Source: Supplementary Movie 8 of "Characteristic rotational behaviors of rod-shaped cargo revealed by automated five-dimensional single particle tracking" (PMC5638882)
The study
The authors build a microscopy method that follows the x, y and z position and the two orientation angles of single gold nanorods, and use it to study transferrin-coated nanorods during uptake by, and inside, living A549 human lung cancer cells.

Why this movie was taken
It follows one vesicle containing a transferrin-coated gold nanorod (40 × 80 nm in most experiments) after uptake. This is label-free parallax-DIC, greyscale, with no fluorescence. The nanorod is a small spot that looks bright, dark or half-bright/half-dark depending on its orientation; cell structures are visible around it. A wedge prism forms two half-plane images of the same sample, in the upper and lower parts of the sensor, so the nanorod can appear twice; the distance between the two images changes with its height. Automatic feedback moves the objective to keep the nanorod in focus, so the background plane may change. No labels mark the tracked nanorod or the image boundary. No clock or scale bar is printed; most experiments used 33 ms exposures, but this movie's frame interval is not stated.

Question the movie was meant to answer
How, if at all, do the position and orientation of the nanorod-containing vesicle change over time inside the living cell?

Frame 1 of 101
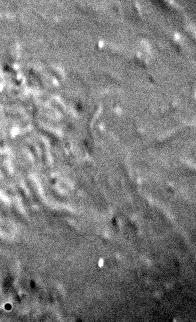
The system is the endocytic traffic of a living A549 lung cancer cell, reported by one gold nanorod carried inside a vesicle. Transferrin on the rod binds transferrin receptors, which normally enter through clathrin-coated pits and reach early endosomes. Free transferrin is mostly recycled to the surface, but a rod carrying many ligands can crosslink receptors; in HeLa cells, transferrin crosslinked at the surface goes to lysosomes instead [PMC4700114]. Kinesin and dynein haul these vesicles along microtubules, between pauses, tethering and jostling by the crowded cytoplasm. If the rod is held firmly by receptors on the inner membrane, its angle reports the vesicle's rotation; if it is loose, it can tumble independently. The movie will test which of these motions occur.

At the start, the vesicle probably sits in smooth, organelle-poor cytoplasm beside a crowded region of granules and curved threads, likely endosomes or lysosomes and mitochondria. The best candidate for its rod is the compact bright spot that recurs directly below in the second half-plane image, one particle seen twice. Both copies are sharp and mainly bright, so at this instant the rod lies at an angle favouring bright contrast rather than a split or dark one. One frame cannot tell whether it holds that angle, or whether the vesicle is paused, tethered or travelling.

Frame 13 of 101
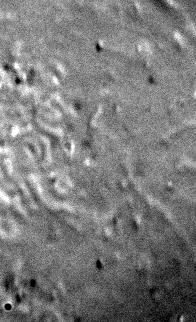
The vesicle stays in place while its rod turns back and forth, so rotation and transport look uncoupled here. The candidate rod's second image swaps between bright and dark seven times in these twelve steps, and its first image goes between bright and split or dark, yet neither copy moves beyond the small shift expected when contrast changes lobe. Their spacing, compared lobe for lobe, changes little. Neighbouring threads, probably mitochondria, keep their place, so a focus or stage shift is unlikely to explain the flips.

A tethered or docked vesicle would do this if thermal agitation or opposing motors rocked it about its attachment; a rod loosely bound inside a stationary vesicle would look the same. The flips are too fast to show whether rotation has a direction.

A second flickering spot in the crowded region, also doubled, may be another rod. Nearby, a granule beside a small ring darkens, brightens, then partly fades, through jostling or because it too carries a turning rod.

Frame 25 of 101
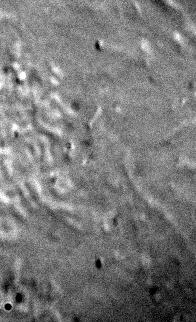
The vesicle is still parked while its rod keeps turning, which strengthens the case for tethering or docking over transport. Both copies of the candidate rod stay in place with nearly the same spacing. Its second image goes from dark to split to dark, brightens once, darkens, then appears bright in three successive frames before returning to dark; the first stays mostly split, with one bright view. The rod may therefore revisit a few preferred angles, as a partly restrained rod or rocking vesicle would, although unseen flips between these views could mimic a dwell.

The cytoplasm around it is not frozen. A short thread, probably a mitochondrion, straightens from a bend while its upper end stays put, perhaps under cytoskeletal pull. Beside the crowded region, one granule brightens then fades. An isolated dark spot in the smooth cytoplasm weakens, returns briefly and weakens again in one place, as a turning rod would, though movement or defocus could do the same. Such local activity, while the vesicle stays put, suggests a restraint specific to it rather than a generally immobile cytoplasm.

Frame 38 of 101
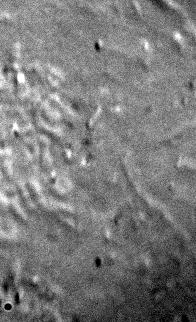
The vesicle remains parked, and its rod now looks more restrained than before: it still turns, but around what may be a favoured angle. The second image of the candidate rod is dark in most views, lightening or splitting only briefly around frames 30 and 33–34, while the first varies between mostly bright and split, then darkens at the end. Neither copy travels. Their spacing narrows a little, but the doubled organelles nearby narrow too, so a slow focus drift explains this at least as well as a sinking vesicle. A rod tumbling freely in the lumen should visit more states, so this favours receptor crosslinking to the membrane plus a tethered, rocking vesicle, though fast unseen flips remain possible.

The second flickering spot also stays put while its dark lobe strengthens, then shrinks, so it may be another restrained rod. Beside the crowded region, a granule fades to a faint ring, and a bright one then appears slightly below. Its neighbours stay sharp, so it may have dipped out of focus and returned, unless a different granule arrived or a rod turned. The short thread keeps its straightened shape, suggesting its earlier unbending was a lasting change rather than a wobble.

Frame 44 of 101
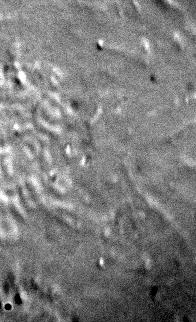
The vesicle stays parked, but its rod leaves the apparently favoured angle. The second image of the candidate rod remains mainly dark, weakening briefly, then turns bright in the last two views, while the first stays split or mostly dark. Neither copy travels. Their spacing widens slightly at the flip, and the doubled organelles begin to widen too, so the objective is probably refocusing. The turn itself should be real: in the paper's calibration movie, fully bright or dark stationary rods keep their contrast through 0.4 µm of defocus either way. A restraint that lets the rod settle and then switch, such as receptor crosslinks or a rocking tether, still fits better than transport.

The granule beside the small ring now looks more like another rod turning in a stationary vesicle: it goes dark, faint, bright, dark, faint, bright in place. This weakens jostling or defocus as the cause of its earlier fading. The second flickering spot regains a strong dark lobe without moving.

In the smooth cytoplasm, the spot that flickered earlier turns strongly dark again in the same place, over a dark patch that may be its second image. It is probably another rod turning in and out of strong contrast, since it shows no path of arrival.

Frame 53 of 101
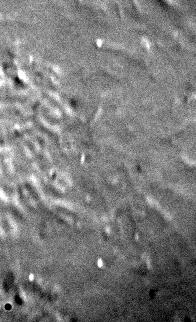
The parked vesicle now holds its rod in a second, apparently stable orientation, the steadiest spell so far. Both copies of the candidate rod turn bright and stay so in all nine frames, with little change in position or spacing. Its earlier favoured angle gave a dark second image, so the rod probably switches between at least two restrained poses, as if receptor crosslinks or the vesicle's tether had rearranged, though brief unseen flips cannot be excluded. Meanwhile the focal plane is still shifting, because the doubled organelles spread apart and the short thread dims, while the rod's own spacing stays nearly level. The vesicle may therefore be changing height slightly relative to those organelles.

Neighbouring probable rods keep changing, so the dwell is local rather than optical. The one beside the small ring goes dark, then bright, then fades to a faint mottled ring, probably by tilting or leaving focus. Another doubled spot, at the crowded region's edge, turns from dark to bright while creeping slightly.

The flickering spot in the smooth cytoplasm comes and goes while its presumed second image stays dark, so either the rod is turning or that pairing is wrong. A separate, isolated dark spot emerges there midway through and stays, perhaps brought into focus.

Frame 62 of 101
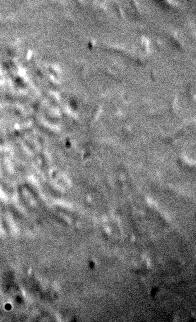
The parked vesicle has begun to travel. The candidate rod stays in place through the first views, then shifts in successive views toward the organelle-rich region. Both copies move by nearly the same amount while nearby organelles stay put, so stage drift cannot explain it; their unchanged spacing means little height change. The motion begins around a turn: the second image loses its bright dwell, briefly recovers, then both copies become mainly dark and stay so while moving. The first step partly includes a contrast-lobe shift, but the later ones do not.

The tether probably released or yielded, letting a motor on a microtubule both advance the vesicle and limit its rotation. Dynein is one candidate, but filament polarity is unknown, and cytoplasmic flow or a dragged tether remains possible.

The doubled spot at the crowded region's edge also creeps, in a different direction, arguing against uniform flow. The rod beside the small ring instead keeps flickering in place. The isolated dark spot in the smooth cytoplasm disappears.

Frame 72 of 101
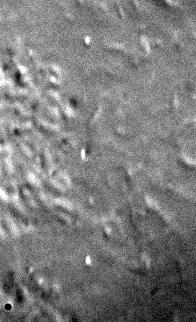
The vesicle moves in fits and starts: it stalls, slips back slightly, then resumes travel toward the organelle-rich side. During the stall both copies of the candidate rod drift a little the opposite way while the rod turns from dark through bright or split and back to dark. Both copies then move together in successive views, with unchanged spacing, so again there is no clear height change. Neighbouring organelles hold position.

A motor that detaches and rebinds, a brief tug-of-war, or an elastic tether pulling back would all fit. The rod stays mainly dark through the first part of the renewed run, but both copies are bright at the end, after further displacement. Motor engagement may therefore limit turning, but my earlier suggestion of restraint during travel holds only partly.

The rod beside the small ring fades to a faint ring in place, while a spot near it turns suddenly bright where a faint dark mark had persisted, more likely a rod turning than an arrival. The doubled spot at the crowded region's edge stays bright in its upper image, then dims.

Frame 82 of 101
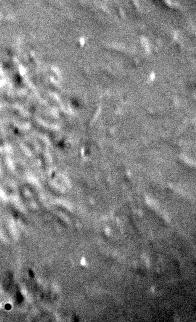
The vesicle pauses again, then resumes travel toward the organelle-rich region, and its rod turns throughout. After a small advance, both copies of the candidate rod hold position laterally for about five frames (74–78), then move on while nearby organelles stay put. During and just after the pause the two copies spread apart, while the spacing of doubled organelles hardly changes. The vesicle therefore probably shifts in height, by roughly 0.1–0.2 µm if the paper's calibration movie shares this scale, as if climbing over an obstacle or along a tilted filament. Other cells' vesicles also alternate runs and pauses, attributed to barriers and transient tethers among other causes [PMC12937800].

Meanwhile the rod goes from bright to split with a strong dark lobe, back to bright, dark, then bright. This weakens my suggestion that motor engagement limits rotation: a motor may pull through a flexible linkage that lets the vesicle rock, or the rod may turn inside the lumen.

In the smooth cytoplasm, the doubtful pairing gains support: the upper spot turns bright, disappears and returns, while its lower partner weakens, darkens, then turns faintly bright. This is probably one rod turning in place. The doubled spot at the crowded region's edge also brightens, then fades as its lower image darkens, and the rod beside the small ring regains dark contrast.

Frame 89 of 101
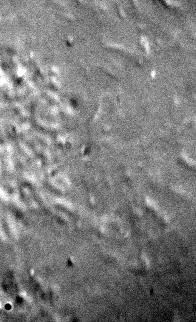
The vesicle makes its steadiest run so far, advancing toward the organelle-rich side in every frame, in similar steps and along a nearly straight line, without a visible stall or slip back. Both copies of the candidate rod move past stationary neighbours. The run is not purely lateral, however: while both copies stay bright their spacing narrows over the first few frames, then starts to recover. The stationary smooth-cytoplasm rod changes spacing less, so focus drift explains only part of this. The vesicle probably dips by about 0.1 µm and begins to come back, if the paper's calibration movie shares this scale. Such regular advance favours one motor team working processively along a gently undulating microtubule over diffusion, although speed and filament polarity remain unknown.

The rod stays mainly bright for most of the run, most strongly early on; then its second image fades and both copies turn dark in the last view. Steady hauling may thus hold one pose for a while, but a flexible linkage or loose receptor attachment still lets the rod turn without stopping transport.

Elsewhere, rotation occurs without a run: the doubled spot at the crowded region's edge turns from dark to bright, the rod beside the small ring goes dark, bright, then faint, and the smooth-cytoplasm rod's second image switches between bright and dark.

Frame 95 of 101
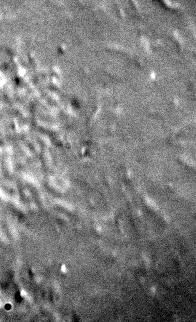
The vesicle keeps running but changes course: its path bends by about 60° around frames 91–93, from a straight line across the smooth cytoplasm to a slanting one along the margin of the organelle-rich region. Both copies of the candidate rod make the turn together while nearby organelles stay put, so it is real lateral movement, and neither stalls or slips back. Their spacing is wider than during the preceding dip and then holds roughly steady, so the vesicle has probably regained height. A motor team following a curved microtubule, or passing to a crossing one, would fit; the filaments are not visible.

The rod turns repeatedly through the bend: its second image goes from dark through split to bright, weakens, rebrightens, turns dark, then bright again. Rotation therefore does not interrupt hauling, and the pose seen earlier in the run was probably not imposed by the motor; flexible linkage or turning within the lumen fits better.

The smooth-cytoplasm rod again turns in place, its second image dark, faintly bright, dark, then bright. Nearby, a faint ring loses its outline as thin threads emerge, probably organelles moving through the focal plane, though slight refocusing could contribute.

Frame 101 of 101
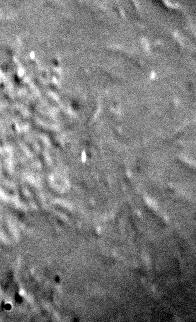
The vesicle follows its new course to the edge of the organelle-rich region, now advancing in uneven steps. Both copies of the candidate rod move together past stationary organelles, nearly halt between frames 97 and 98, then advance again to the end. Their spacing narrows slightly while that of the stationary smooth-cytoplasm rod holds, so a small loss of height is possible. A motor team that pauses, perhaps at a crowded spot or a microtubule crossing, then resumes would fit.

The rod turns throughout: its second image goes bright, dark through the near-halt, bright and dark again. Rotation therefore accompanies both moving and stopping. Over the movie, the vesicle passes from parked rocking to intermittent, then directed transport, with orientation only loosely coupled to position; rocking of the whole vesicle cannot be separated from turning inside it.

The probable rod beside the small ring flashes bright, then dark, and fades in place. Its neighbour, the spot that turned suddenly bright earlier, settles again into strong bright contrast, suggesting a restrained pose. The second images of both lie outside the view. The smooth-cytoplasm rod also stays bright in both images.

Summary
A transferrin-coated rod probably enters this A549 cell through transferrin receptors and then rides in a vesicle whose position depends on tethers, motors and crowding. Its changing contrast reports turning, by the whole vesicle or by the rod inside it. Time is given in frames because the interval is unknown.

From frame 1 to about 58, the vesicle stays parked while the rod turns. The rod revisits some contrast states, with its second image mainly dark in frames 24–42 and both images bright in frames 45–53, suggesting partial restraint. Between frames 58 and 62 the vesicle starts moving toward the organelle-rich region. It stalls and slips back slightly in frames 62–67, resumes, pauses again in 74–78, then runs steadily from about 79. Around frames 91–93 its path bends by about 60°, and it reaches that region's edge in uneven steps by frame 101. Release from a tether followed by microtubule motor transport is the likeliest cause, but neither is visible. The rod keeps turning during travel.

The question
Both change, so the movie answers the question partly. The vesicle's lateral position is the clearest result: both images of the candidate rod stay put in frames 1 and 38, then shift together past stationary organelles in frames 62, 82 and 101, with one marked turn in the path. Orientation also changes, from bright in frame 1 to split or dark in 38, bright in 82 and dark in 101, both while parked and while travelling. Turning is therefore only loosely coupled to transport. Height probably changes by small amounts during travel: the image spacing widens in frames 76–80, narrows by 85–86 and widens again by 90, more than for stationary neighbours. That would be 0.1–0.2 µm each way if the paper's calibration movie shares this scale. Total height cannot be read from spacing alone, because feedback moves the focus; the organelles' own spacing shows a focus shift in about frames 37–53. The two angles, rotation direction and speed cannot be read by eye, brief flips may be missed, and the tracked rod is unmarked.

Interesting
1. The vesicle leaves its parking place around a turn of the rod (frames 54–62), after a spell in a different apparent pose (45–53). Tether rearrangement might precede release. Confidence is low, from one event and with refocusing just before. Fitted angles and positions from many departures, compared with randomly shifted times, would test it.

2. The vesicle travels steadily after its pauses, dips and recovers in height, bends its path, and rotates through it all (79–95). This could mean an undulating or crossing microtubule, with a flexible motor linkage or a rod loose inside its vesicle. I am confident of the travel, bend and turning, moderately of the height changes, but not of the cause. Labelled microtubules, dynein or kinesin inhibition, and a second marker on the vesicle membrane would help.

3. Other probable rods flicker with little or no travel, including one beside the small ring and one in smooth cytoplasm, which flickers dark early and is bright in frames 82 and 101. Parked rotation may be common, with docking varying between vesicles. Confidence is moderate, since their identity is unconfirmed. Rod-specific scattering plus Rab5, Rab11 and LAMP1 markers would test whether compartment predicts mobility.

